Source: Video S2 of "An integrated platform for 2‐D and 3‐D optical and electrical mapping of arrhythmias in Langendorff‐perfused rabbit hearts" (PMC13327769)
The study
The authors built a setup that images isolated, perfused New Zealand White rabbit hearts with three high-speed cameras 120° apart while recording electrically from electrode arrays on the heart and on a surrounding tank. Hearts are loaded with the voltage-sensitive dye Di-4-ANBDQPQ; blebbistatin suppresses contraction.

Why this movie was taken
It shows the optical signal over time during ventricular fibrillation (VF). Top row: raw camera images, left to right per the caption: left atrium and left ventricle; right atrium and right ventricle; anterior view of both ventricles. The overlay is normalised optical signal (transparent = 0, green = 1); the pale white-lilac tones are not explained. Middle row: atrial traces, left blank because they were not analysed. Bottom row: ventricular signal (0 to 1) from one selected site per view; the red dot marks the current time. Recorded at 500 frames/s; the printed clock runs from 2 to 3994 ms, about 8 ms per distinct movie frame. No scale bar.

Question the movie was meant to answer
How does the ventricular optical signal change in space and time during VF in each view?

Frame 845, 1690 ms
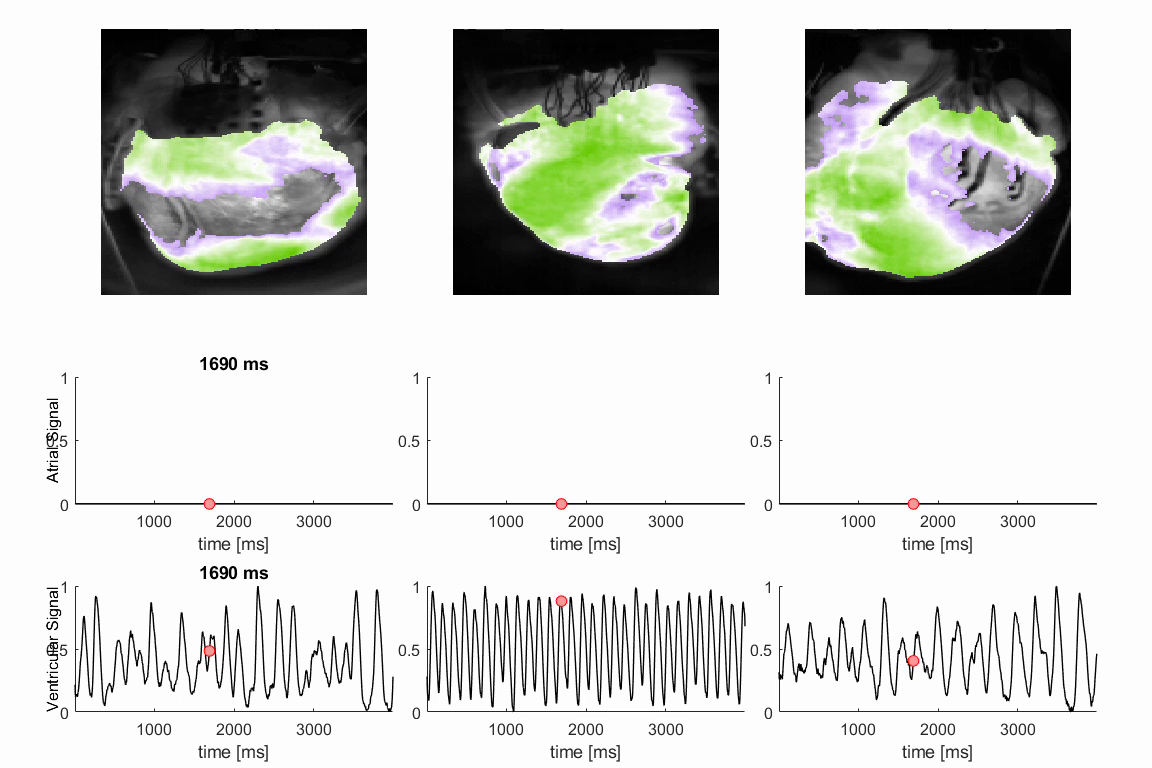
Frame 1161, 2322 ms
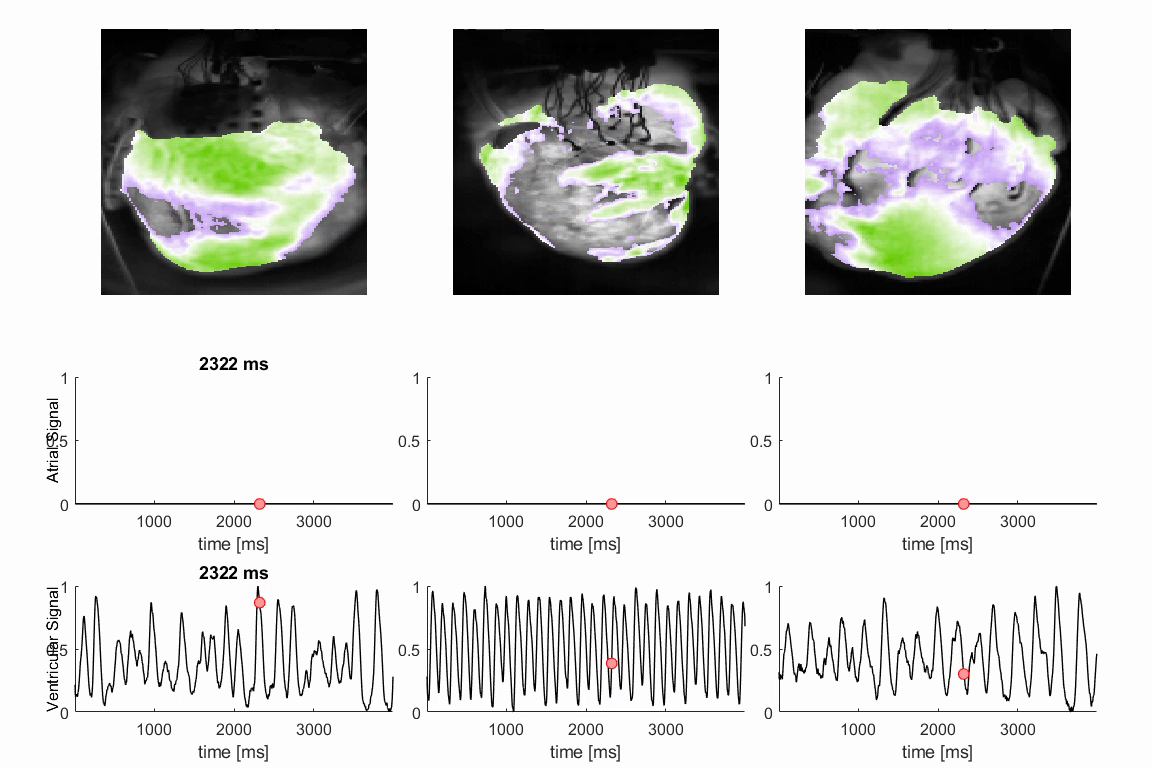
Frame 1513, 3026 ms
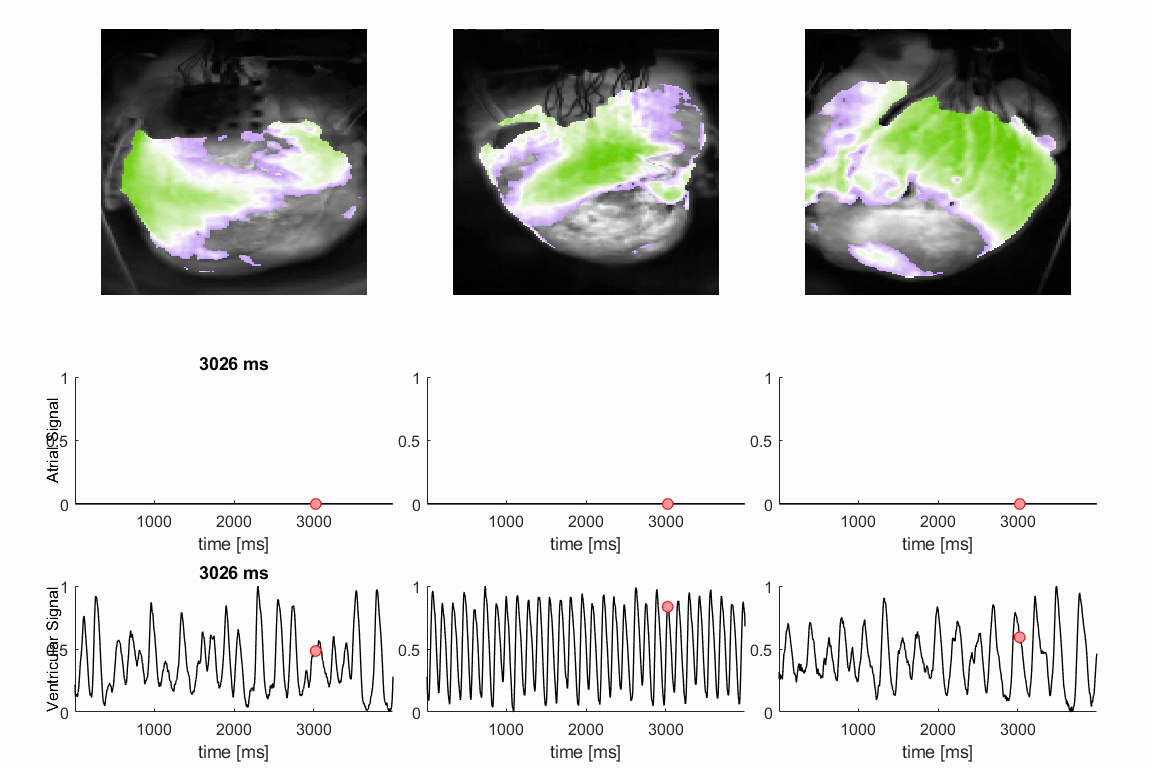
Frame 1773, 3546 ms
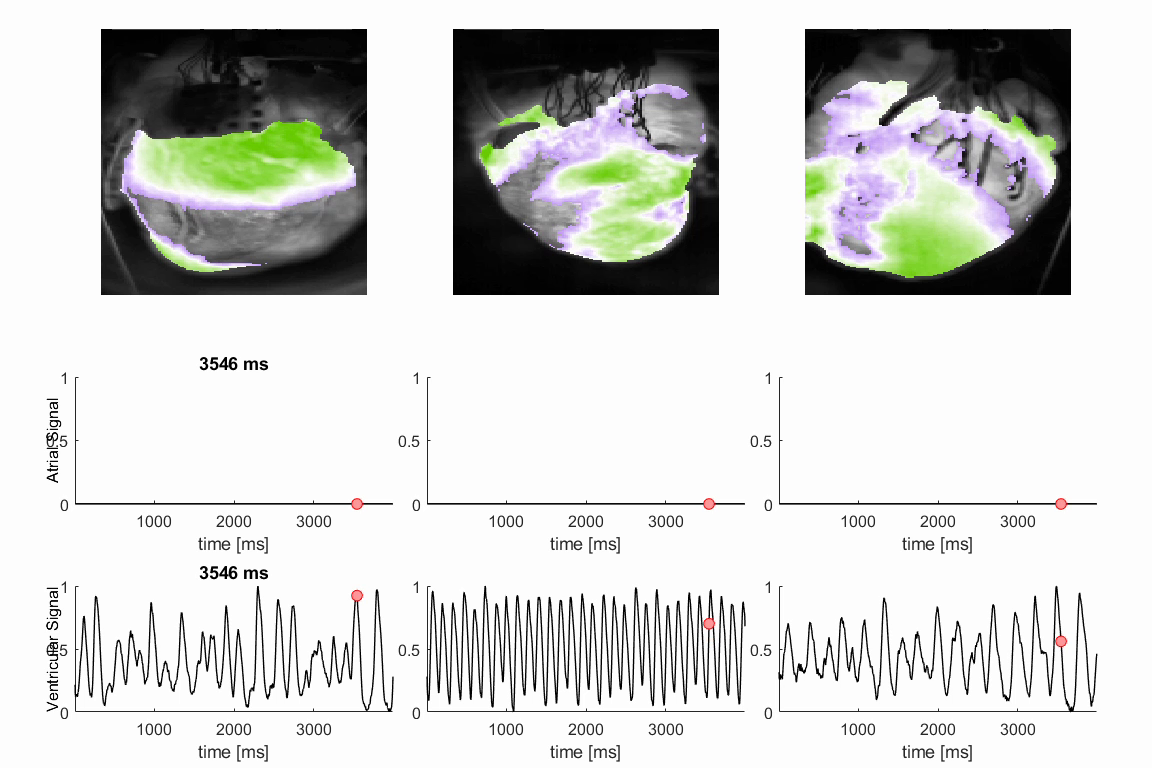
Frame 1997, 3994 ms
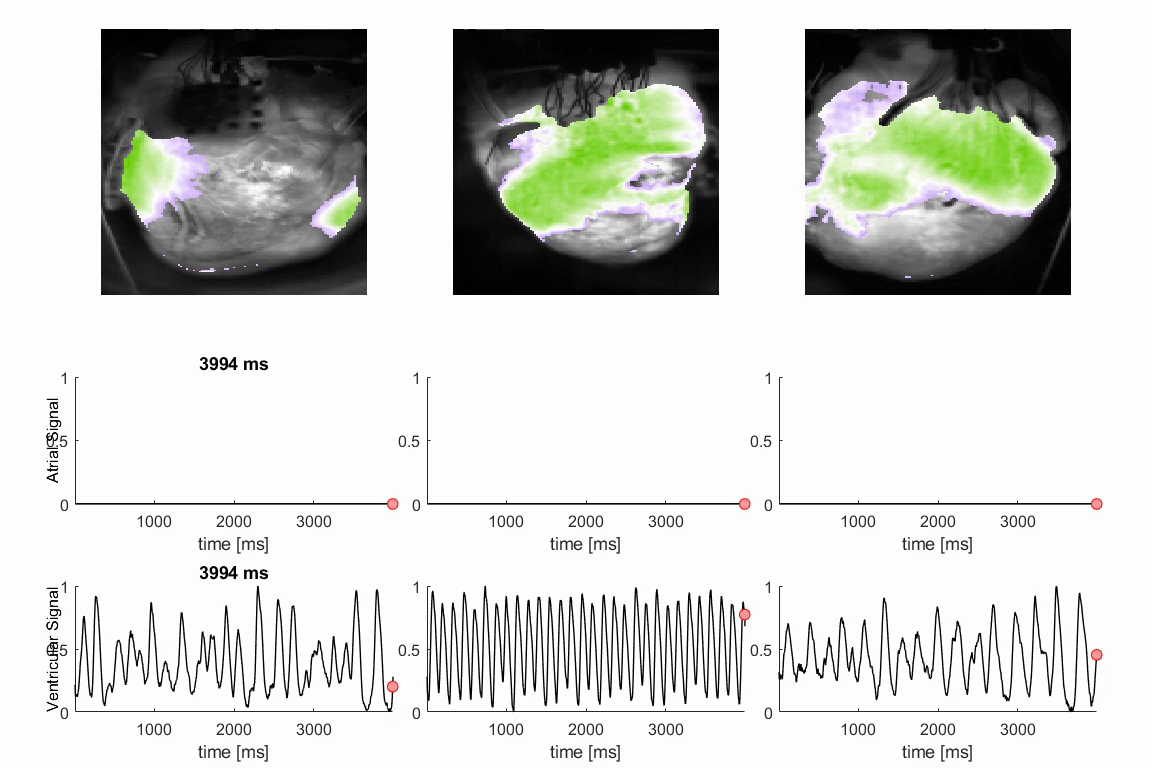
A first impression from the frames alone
A strong wave enters almost fully recovered left ventricular muscle and dies out. Seen: at 3650 ms a strong patch points inward from the far margin while the rest of the left ventricle is near its minimum and the site reads about 0.04. The kymograph then shows only a small, weak, isolated spot near frame 1840 (about 3680 ms), and the next full activation comes near 3800 ms. Inference: simple refractory block is not obvious, because the tissue ahead already looks repolarised. Post-repolarisation refractoriness, current-to-load mismatch at a narrow front, or a poorly coupled border could stop it. This may be a different kind of failure from the one in the notes, where waves meet still-depolarised muscle.

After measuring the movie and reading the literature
Fibrillation wave stalls at rested heart surface
In one fibrillating rabbit heart, one electrical wave stopped at left ventricular surface muscle that had been quiet for about 0.17 seconds, longer than that spot had rested before its other activations; why it stopped is untested.

What cannot be tested comes first. The movie gives no raw fluorescence away from one site per view and no depth, and the only other movie has no fibrillation. The cause of this event is therefore inference, from 1 wave in 1 heart.

The event itself is seen. A wave enters the left ventricular view from the posterior margin at about 3562-3578 ms, moves obliquely toward the apex, slows, and stops with its tip in mid-ventricle by 3666-3674 ms. Its area shrinks after 3658 ms without further tip advance. An apical remnant persists until the next posterior wave joins it at about 3698-3714 ms, so the front failed but activity did not vanish everywhere. The patch looks stronger than it probably is, because colour seems rescaled in each frame; my correction is rough. Timing rests on the fixed display cut near 0.3.

Whether the muscle ahead was rested depends on the edge. Along the upper edge the previous wave had cleared only 16-32 ms earlier, so ordinary refractoriness can explain that side. At the tip and lower edge the surface had been quiet for about 168 ms. Just beyond the tip the rest was about 184 ms, longer than all 13 earlier measurable gaps before activation there (56-136 ms). Of 25 entries tracked on the main path this is the only one to halt facing such rested tissue, and it does so on 4 of 4 usable paths. Collisions, and a tracker that sometimes jumps between waves, weaken that comparison.

I favour, at about 30%, a front trimmed by the refractory wake until its tongue could not drive the load ahead: it narrows from 41 to 20 px. The evidence against is substantial. The wider waves I compared it with are fused or simultaneous in this zone, and some narrow readings were not followed by a stall. Activity below the surface is nearly as likely (25%). A direction-dependent border (20%) also stands: waves cross from the anterior side, but I found no other clean crossing from the posterior side. Hidden depolarisation below the cut is possible; the one readable site, about 50 px away, stays below 0.1.

The source paper's only VF figure shows single activation and phase maps, and the passages read do not describe this event. Source-sink block is known, as are collapse of poorly supported waves and self-termination in simulated rabbit fibrillation. What remains is a measured example. More episodes with raw and intramural signals would decide.

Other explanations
(a) Depth: surface quiet, deeper layers active or refractory, or the wave turns intramurally. For: VF is three-dimensional; weak isolated patches appear ahead of the old tip at 3722-3730 ms. Against: they are weak and lie between two incoming waves; no depth data. About 0.25.
(b) Direction-dependent or poorly coupled border. For: posterior waves often end or meet others near d=100-130, and I found no other clean posterior-to-anterior crossing. Against: waves cross in the opposite direction (e.g. about 546, 1562, 3042 ms; onset falls from d=170 to d=110), so it is not a barrier in both directions. About 0.20.
(c) Sub-threshold depolarisation ahead, hidden below the 0.3 cut. For: only one site is readable there. Against: that site reads 0.01-0.09 from 3634 to 3714 ms, but it is about 50 px from the tip. About 0.12.
(d) Post-repolarisation refractoriness alone. Against: shorter rests (32-144 ms at d=130) were followed by activation of the same spot, although some of those may be fused or electrotonic. About 0.10.
(e) Display artefact. Colour exaggerates strength; timing uses the fixed visible/transparent cut. About 0.03.

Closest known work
Nearest opened: PMC5874259 (passages), a review of source-sink mismatch causing functional block in re-entrant VT, dependent on the interval between waves. Same: block not set by refractoriness alone. Differs: infarct border geometry, VT.
PMC3817246 (passages): simulation; a critical source-sink profile separates wave expansion from collapse. Differs: not VF recordings.
PMC4637469 (passages): simulated rabbit VF in which reentrant waves break up and self-terminate, with hidden filaments. Differs: simulation, no test of rest time ahead.
PMC7034916 (passages): epicardial wavebreaks in hypothermic rabbit hearts during paced stimulation; no rest-time analysis seen.
PMC13725593 (listing only): restitution in rabbit VF; not opened, could overlap.
Left as new: only a measured example in VF of one front halting at surface muscle rested longer than before its other activations. Ten searches of open papers, so absence of a closer match is weak evidence.

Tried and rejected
Amplitude from colour: not trusted, since colour probably shifts per frame; my correction also failed to improve the fit. Simple refractory block everywhere: rejected for tip and lower edge, kept for the upper edge. A barrier in both directions: rejected by anterior-to-posterior crossings; a one-way barrier is not rejected. Width as a clean predictor of success: not established, because the wide comparison waves are fused or simultaneous. The 3680 ms spot as the wave's continuation: not accepted. Path +10 ran along the edge and was not used. Matching to other views was not done because they cannot be registered; onset maps are in a check. A check ran out of memory.

